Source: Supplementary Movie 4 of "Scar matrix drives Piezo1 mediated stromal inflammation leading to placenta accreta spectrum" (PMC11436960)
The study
The authors build a culture model of the uterine scar left by cesarean surgery and test how human endometrial stromal fibroblasts, decidualized in culture (dESFs), affect invasion by extravillous trophoblasts (EVTs), the fetal cells that enter the uterine wall during placentation.

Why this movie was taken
To test the role of NFKB1, a gene of the NF-κB pathway, in the fibroblasts. Spheroids of primary human EVTs are placed on dESF monolayers on a nanopatterned, scar-mimicking substrate. Left panel: dESFs given a scrambled control. Right panel: dESFs with NFKB1 silenced (KD) by CRISPR/Cas9. The green signal is labelled EVTs in the frames; the dye is not stated. The fibroblasts are not visibly marked. The white line appears to be the traced outline of the EVT area, but this is not stated. The small green spots outside the spheroids are not identified. The printed clock runs from 0 to 20 h over 11 frames, so about 2 h apart. No scale bar.

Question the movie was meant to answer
Does silencing NFKB1 in the fibroblasts change how the EVTs spread over time, and if so, how?

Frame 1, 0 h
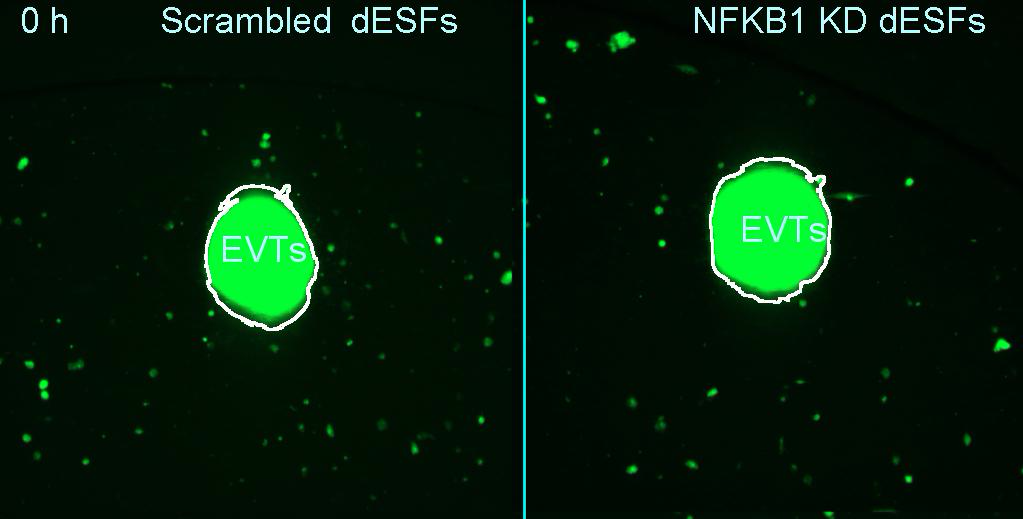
Two cell populations meet here as they do at the maternal-fetal boundary: extravillous trophoblasts, packed into a spheroid, sit on a sheet of decidualized stromal fibroblasts that the label does not reveal. In pregnancy, EVTs leave the anchoring villi and move through the decidua toward the spiral arteries, and the decidual stroma sets how far they get through its matrix, its adhesion and contractility, and the cytokines and protease inhibitors it secretes. A scar may upset that control, which the nanopatterned substrate is meant to mimic. NFKB1 encodes p105, which is processed to p50. p50 pairs with RelA to activate inflammatory and matrix genes, but p50 homodimers can repress them, so losing it in the fibroblasts could either open or close the path. Because only the fibroblasts are edited, a difference in spreading would point to the stroma's influence on the EVTs.

At 0 h neither spheroid has visibly invaded: each is a compact, smooth-edged mass with no broad skirt of cells, its outline lying close to the bright body. The two start at similar size, the one on knockdown cells slightly wider, so later growth should be judged against each one's own start. The scattered spots, present on both sides already, may be loose EVTs, debris or fibroblasts that took up dye, and cannot be counted as invasion.

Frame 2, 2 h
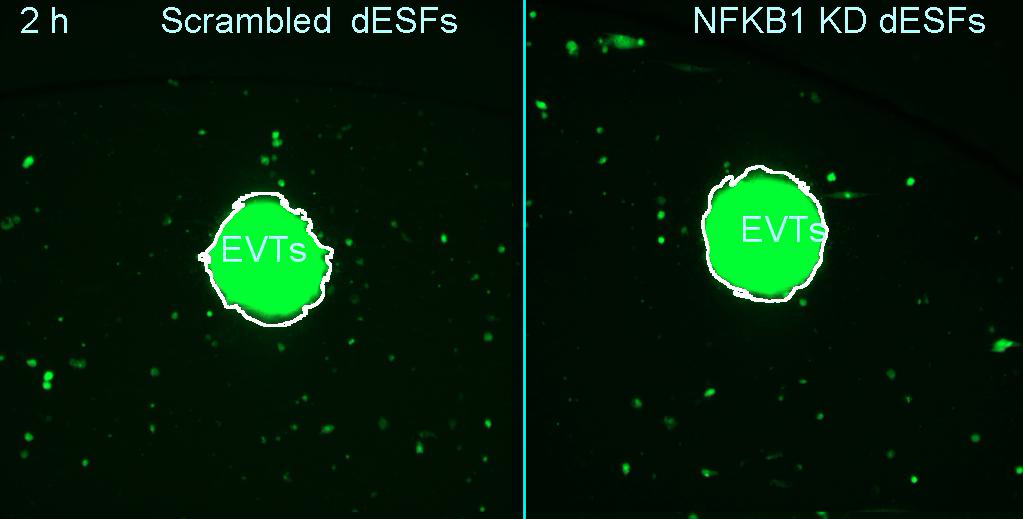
The EVT spheroids have not yet sent cells out, but the control has begun to broaden across its first long axis. It widens by nearly a fifth while shortening by a little under a tenth, so its area hardly changes. The one on knockdown fibroblasts also shortens but barely widens, and its area falls by about 7%. Cell-cell adhesion and actomyosin tension in the EVTs would pull a freshly placed aggregate toward a sphere, and settling onto the monolayer could add to the control's widening. The loose spots around both spheroids suggest another cause: after allowing for drift they shift in both directions, roughly twice as far along the axis of the control's widening as across it. Some are therefore probably motile cells following aligned fibroblasts or the pattern, and EVTs at the control's rim may be meeting the same guidance.

The control's margin is now more uneven, with small bumps at its flanks that could be first protrusions, but they are too small to separate from tracing error. Neither side shows a skirt of outgoing cells. The control's wider shape could still reflect how each aggregate settled, so it does not yet show an effect of NFKB1 loss.

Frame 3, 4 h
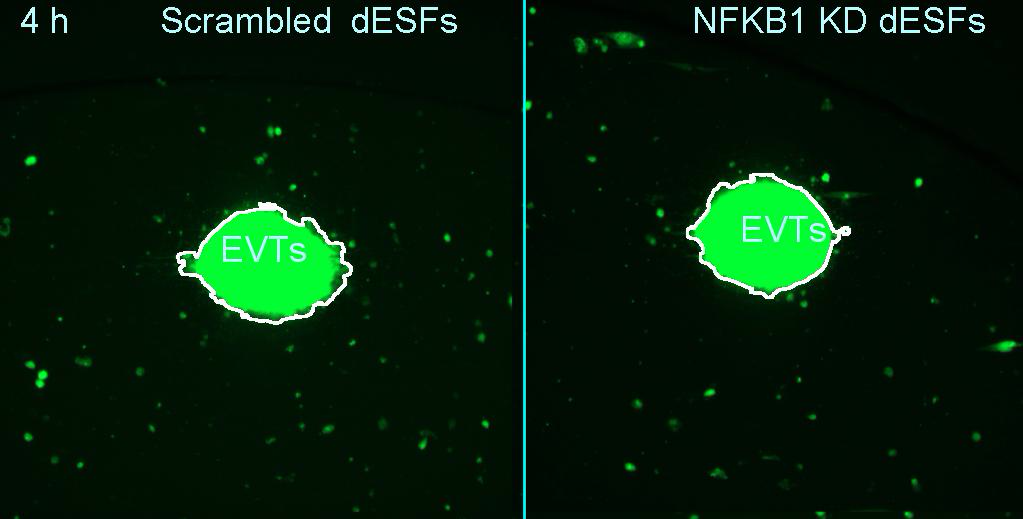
The EVTs have begun to spread along one axis, so the lag is ending on both stromas, and sooner on the control. The control spheroid lengthens by nearly a third and flattens across, its two pointed ends growing where the flank bumps stood at 2 h, which makes those bumps more likely to be real protrusions. Its area rises by about a tenth, the first net gain. The spheroid on NFKB1-knockdown fibroblasts stretches along the same axis by about a quarter, but its area does not grow and stays below its starting value, so its change is reshaping only. Both have passed through round into an oval, which surface tension alone would not do, so the change at 2 h was probably the start of this elongation.

A shared direction suggests contact guidance, with fibroblasts and their matrix aligned by the nanopattern and EVTs at the rim pulling along them. The few elongated cells nearby lie roughly along this axis and the loose spots still move mainly along it, though the pattern's orientation is not given. Small spots now also gather just outside the knockdown's long sides, possibly cells or fragments left behind as those sides draw in. The control's earlier gain is a first hint of a difference, but slower attachment of one aggregate would look the same.

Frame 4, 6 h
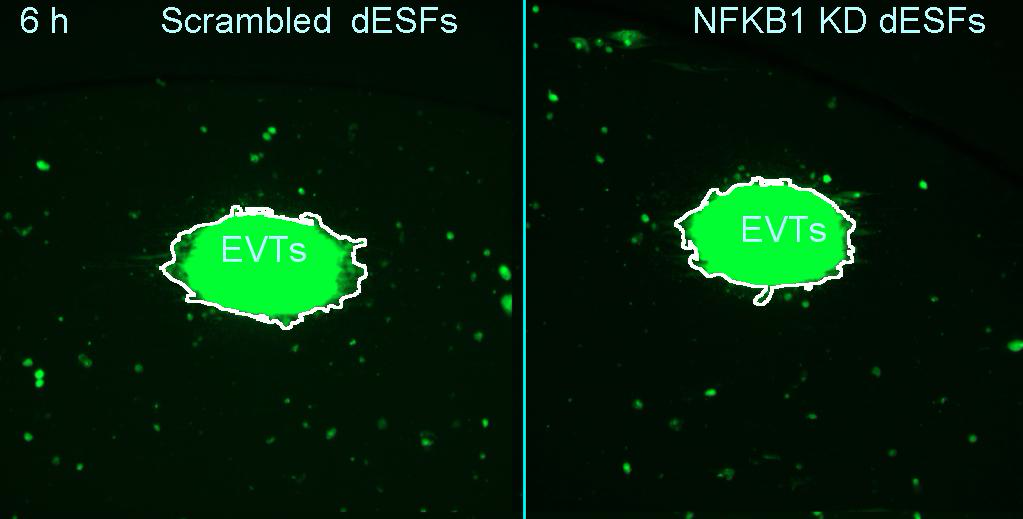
EVTs at both poles of each spheroid are now probably leaving the packed mass and crawling out along the shared axis. On both stromas the ends carry a ragged fringe dimmer than the body, as expected where a thick aggregate thins into a layer of cells, while the long sides stay comparatively smooth. Both spheroids lengthen by nearly a fifth in labelled extent. The control keeps about the same breadth and gains about a quarter in outlined area. The one on NFKB1-knockdown fibroblasts narrows, yet makes its first net gain, of nearly a fifth, so it too is now spreading as well as reshaping.

Fine streaks beyond the poles run along the same axis, most newly at one end of the knockdown spheroid. They strengthen the contact-guidance reading, but could be EVT protrusions or aligned fibroblasts carrying dye. The thin loop below the knockdown spheroid, like the one at its tip at 4 h, is probably a tracing artefact.

Fibroblasts without NFKB1 therefore still permit polarized spreading, but it starts later or from further back. The control covers about 1.4 times its starting area and the knockdown only about 1.1 times. The outlines themselves differ by only about a tenth because the control began smaller, so the early difference is larger than it looks.

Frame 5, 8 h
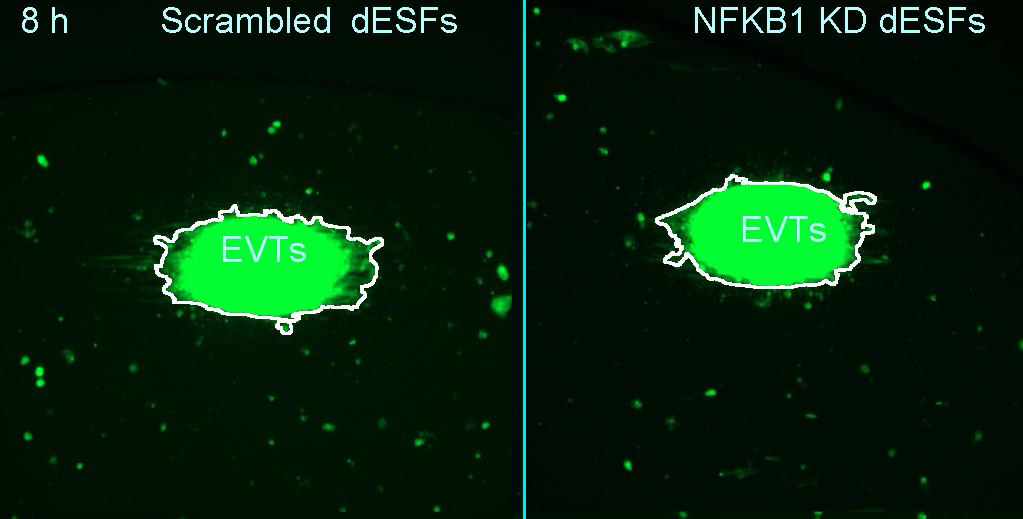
EVTs at both poles are now extending beyond the packed mass on both stromas, and the long sides still advance little. The bright cores change little while the dim, streaked fringes at their ends lengthen, as expected if rim cells pull outward along the substrate and leave a thinner layer behind them. Beyond the control's outline, fine streaks reach farther from one pole than at 6 h. This growth out of the spheroid favours EVT protrusions or migrating cells over dye-carrying fibroblasts, though it does not exclude them, and it means the outline may miss the thinnest leading edge. Dim streaks and small bodies also lie just beyond one knockdown pole, so its front is undertraced too.

The control's outline lengthens by about a tenth. The one on NFKB1-knockdown fibroblasts lengthens by about a sixth to a fifth, but part of that is a pointed, dim tip and a thin loop, which may be tracing; the labelled mass itself lengthens by about a tenth, like the control. Both gain roughly an eighth to a sixth in outlined area. The two stromas are therefore letting EVTs out at similar rates over this interval. The control keeps the lead it had at 6 h, but does not add to it.

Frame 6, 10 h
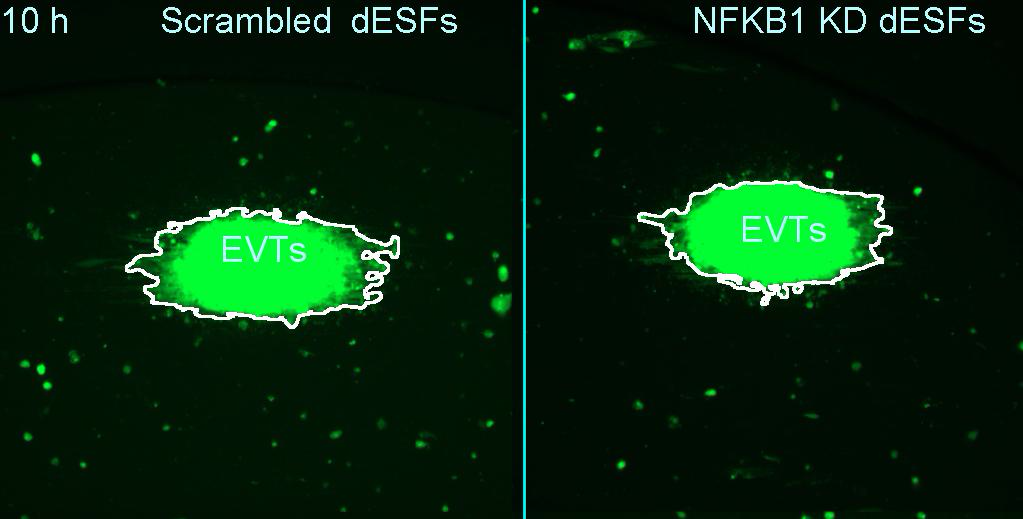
EVTs on both stromas keep feeding the two ends, and at the control's ends the advance now looks like separate fingers rather than a smooth front. The control's outline lengthens by about a fifth with little change in breadth. Its dense core is slightly longer and flatter, with a frayed edge that grades into the dim fringe. Cells are probably peeling off the aggregate into a thinner layer, the foremost ones pulling followers along aligned fibroblasts or matrix. One finger now lies where streaks ran beyond the outline at 8 h, which supports reading some of those streaks as EVTs.

On NFKB1-knockdown fibroblasts, the outline lengthens by roughly a sixth, but partly through a thin spike whose tip encloses a loose body that already lay beyond this pole at the start, so the spike is not outgrowth. Leaving it out, the gain is nearer a tenth. The opposite end broadens with dim signal, a more convincing gain.

The scattered spots keep shifting in opposite directions, two to four times farther along the shared axis than across it, so some are probably motile cells. The control has reached nearly 1.8 times its starting area and the knockdown 1.4 times, a difference that was mostly in place by 6 h and that one spheroid per condition cannot assign to NFKB1.

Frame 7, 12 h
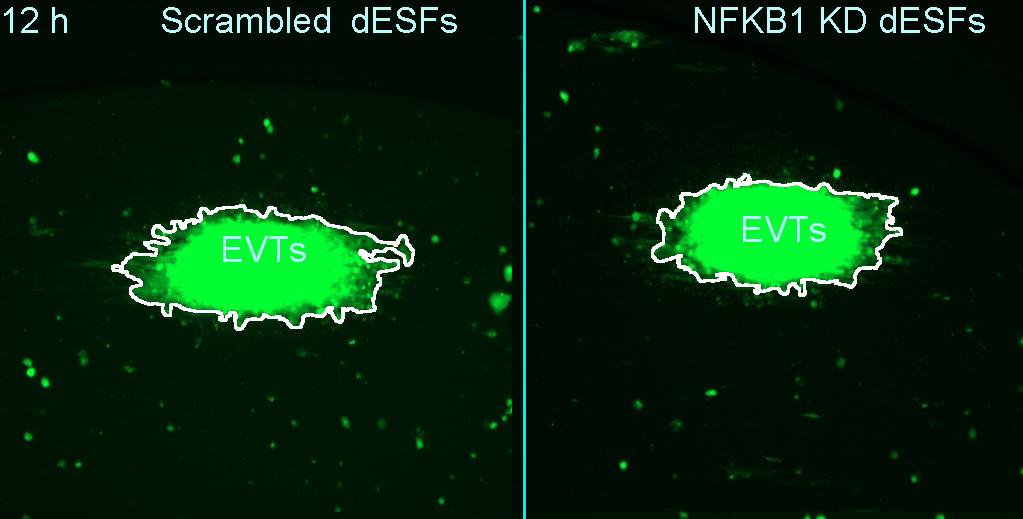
EVTs keep advancing from both poles on both stromas, and at one control pole the cells behind the leading fingers are catching up. The lower gaps between that pole's fingers have closed into a continuous edge, and small rounded bodies, probably individual EVTs, now stand out in the dim fringe, as expected if followers move into tracks opened by leaders. The uppermost finger pushes farther out. The control's outline lengthens by about a tenth. Short bumps with faint signal also appear along one long side, but they gain little ground, so guidance along the axis still dominates.

On NFKB1-knockdown fibroblasts, the spike traced at 10 h has gone, leaving its loose body outside again, and a broader, dimly filled lobe stands in its place. Without the spike, this outline also lengthens by a little under a tenth. Streaks and small bodies still lie beyond its poles, so its front may be undertraced. The control's outline is now about a fifth longer despite starting slightly narrower, though in labelled signal the lead is nearer a tenth. This hints at a more permissive stroma with NFKB1 intact, but relative to each one's start the gap has grown little since 6 h.

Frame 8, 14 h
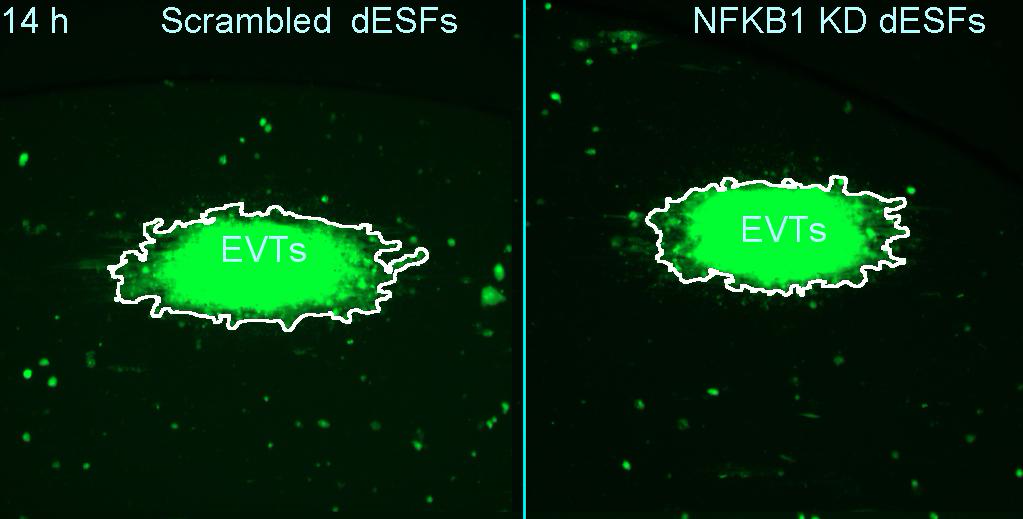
EVTs are now filling in behind their leaders more than extending the front, on both stromas. At one control pole, the point and the notch beside it become a blunt, dimly filled end. At the other, the margin moves up toward the single long finger, which pushes a little farther and now shows several rounded bodies in single file, probably a short chain of EVTs. On NFKB1-knockdown fibroblasts, the gap between the two lobes at one pole also closes, and brighter clumps, probably individual EVTs, appear in the fringe. The opposite, blunter edge there splits into short fingers, so leader-and-follower advance does not need stromal NFKB1.

Both outlines lengthen by only about a twentieth, with breadth little changed, and both gain a little under a tenth in area. One new bump on the knockdown spheroid's long side simply encloses a spot that was already outside it, so it is not outgrowth.

The control's outline remains about a fifth longer. Its thin finger accounts for part of that lead; when thin tips are left out on both sides alike, the lead is about an eighth, and the labelled mass shows about a tenth. Equal gains on the two stromas over this interval mean that NFKB1 loss is not slowing the advance now, whatever it did earlier.

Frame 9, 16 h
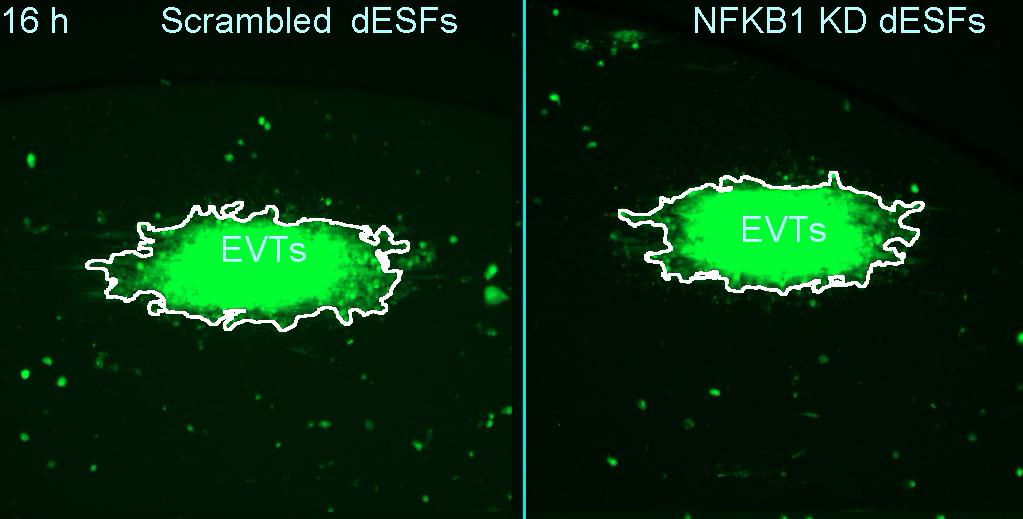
EVTs are still pushing out along the axis on both stromas, and at one control pole a group now stands apart from the mass. Several rounded bodies, probably the chain that filled the long finger at 14 h, form a loose cluster just beyond the rim there. The finger has dropped out of the outline, but the cells have not retreated. The control also gains a pointed extension at its other pole.

On NFKB1-knockdown fibroblasts, a narrow finger appears at one pole, but its tip encloses the same loose body that has lain ahead of this pole since the start and has been moving outward along the axis. Most of that length is therefore the outline reaching a separate cell, with only dim streaks between. The opposite pole's fingers lengthen slightly, and the dense core frays into streaks at its ends, consistent with continued supply from the aggregate. Breadth hardly changes.

The control's outline is nearly unchanged in length, while the knockdown's grows by about a sixth, cutting the apparent lead to about a twentieth. That is mainly tracing: one outline lost real cells and the other gained a loose one. In faint labelled signal both lengthen by a similar twentieth or a little more, and the control's outlined area stays about a tenth larger, so the control's modest lead has not shrunk.

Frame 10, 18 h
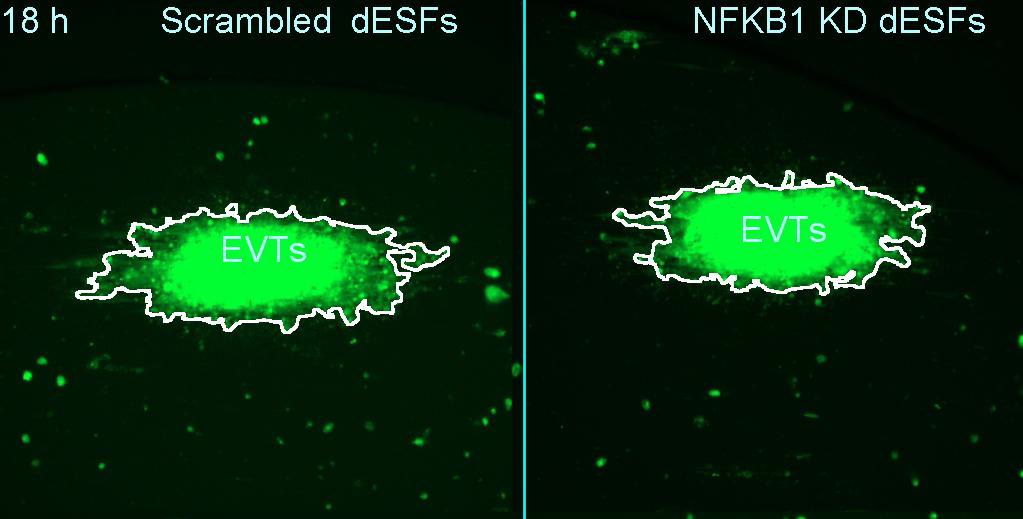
EVTs on the control stroma still feed both poles, but most of their apparent advance here recovers cells missed at 16 h. One pole's outline again takes in the cluster that lay just beyond the edge then, as a long finger that now reaches almost to an older loose spot. At the other pole the tapered lobe broadens and moves slightly outward, while the fringe behind stays grainy with probable individual EVTs. Two small bumps on a long side persist in place, so they may be real protrusions, but they gain little ground across the axis.

On NFKB1-knockdown fibroblasts, fingers persist at both poles, separated by deeper notches, and the longest still ends on the loose body. Its outline lengthens by only about a twentieth, against about a seventh for the control, but labelled fronts advance by a similar small amount on both. The control's traced lead is now roughly a sixth. Without the thin fingers on either side it is about a tenth to an eighth, in line with the labelled signal, so the lead is not just a product of tips. An NFKB1 effect on spreading fits but remains unproven from one spheroid each.

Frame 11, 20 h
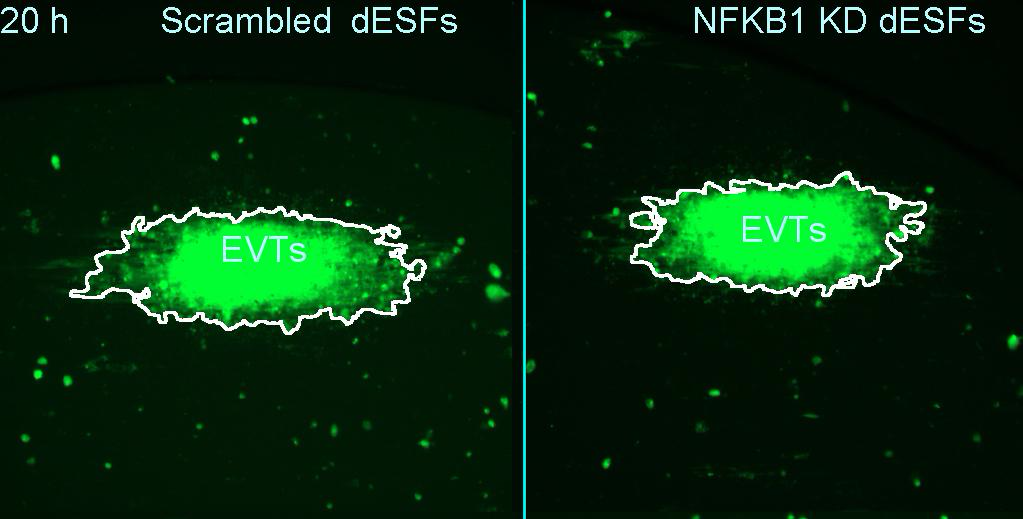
EVTs end the movie filling in behind their leaders on both stromas while the faintest fronts still inch outward. At one control pole the long finger has dropped out of the outline again, yet its cells are plainly there: a chain of distinct bodies stretches beyond the rim to an older loose spot, so a small group, probably EVTs, appears to be travelling in file ahead of the mass. The notches between fingers at the control's poles largely fill into broader, dimly populated edges, and one knockdown pole fills partly, as expected when followers occupy tracks already opened. Both outlines shorten by about a twentieth, but this is tracing and not retraction, since the faint labelled area grows by about a twentieth on both. The knockdown's loose body lies outside once more.

The control's outline remains about a fifth longer at similar breadth, and about a tenth to a seventh longer without thin tips. Relative to its start, the control has covered about 2.4 times its area and the knockdown about 1.8 times. Most of that gap was present by 6 h; since then each has grown by nearly the same factor. This fits fibroblast NFKB1 modestly supporting the start of EVT spreading, perhaps through cytokines or matrix remodelling, more than its later rate. NFKB1 loss does not abolish axial guidance or leader-follower advance, and one spheroid per condition cannot settle the size or cause of any effect.

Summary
EVTs, the fetal cells that enter the uterine wall, leave a packed spheroid by crawling over decidualized fibroblasts, whose adhesion, matrix and secreted signals can help or restrain them. At 0 h both spheroids are compact and slightly taller than wide. By 4 to 6 h each has shortened across that first long axis and elongated at right angles to it. The control gains area from about 4 h; the knockdown first loses nearly a tenth and gains only after 4 h. From 6 to 10 h, EVTs at the two poles thin into dim, ragged fringes while the long sides barely advance, which suggests guidance by aligned fibroblasts, matrix or nanopattern. From 10 to 20 h, fingers extend and the gaps behind them tend to fill, probably as followers enter leaders' tracks, and one chain of bodies moves out ahead of a control pole. The dense core stays about the same length over this time, as if supplying the fringes. Over 20 h the control's outline lengthens about 3.1-fold and the knockdown's about 2.4-fold. The outlines stall at the end, but the faintest fronts still advance beyond them.

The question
Partly. EVTs spread less on NFKB1-knockdown fibroblasts: outlined area reaches about 2.4 times its start on the control and 1.8 times on the knockdown, and the control's outline ends about a fifth longer, or a tenth to a seventh without thin tips. The shortfall is mostly early. By 6 h the control has reached about 1.4 times its starting area and the knockdown 1.1 times; from 6 to 20 h they grow by similar factors, about 1.8 and 1.7. The labelled signal shows the same timing. The apparent narrowing at 16 h is tracing, since the control's outline lost real cells and the knockdown's reached a loose one. Knockdown leaves the direction and the fingered pattern intact. The movie therefore fits fibroblast NFKB1 modestly supporting the onset of spreading more than its later rate, which 0, 6 and 20 h show best. A candidate link is IL-8, an NF-κB target that a companion movie appears to test as an attractant, but nothing here measures it. Slower settling of one aggregate could also delay onset, and one spheroid per condition and unshown knockdown efficiency leave size and cause open.

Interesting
First, both spheroids reshape across their original long axis before fringes appear, and loose spots on both sides already move mainly along the new axis from 0 to 2 h, when the aggregates have hardly elongated. The guidance therefore probably lies in the fibroblast layer or pattern and not in the spheroid. Anisotropic fibroblast layers have been used to study trophoblast spheroid invasion, and decidualization raises fibroblast matrix and actomyosin force (PMC12373941). The study's other fluorescent spheroid pair ends far rounder, about 1.1 to 1.3 times as long as broad against 2.5 to 2.8 here, though cells and substrate may differ. Rotating or flattening the pattern, and inhibiting myosin in each cell type separately, would test this.

Second, fingers form and then fill on both stromas, suggesting leader EVTs that open paths for followers. My confidence is moderate. Tracing creates and removes some tips, and the knockdown's longest finger ends on a body that was loose from the start, but the control's long finger holds a row of real bodies. Nuclear labels with single-cell tracking, and ablation of tip cells, would show whether followers depend on leaders.

Third, from about 12 h the control's mass looks grainier and more frayed, while the knockdown's stays more solid. Fibroblast NFKB1 might affect EVT release from the aggregate more than leader speed, which would also fit the late onset. My confidence is low, since the signal is saturated and the knockdown's spheroid began larger and may be thicker. Confocal cell counts in core and fringe, across replicates and with NFKB1 restored, would test it.

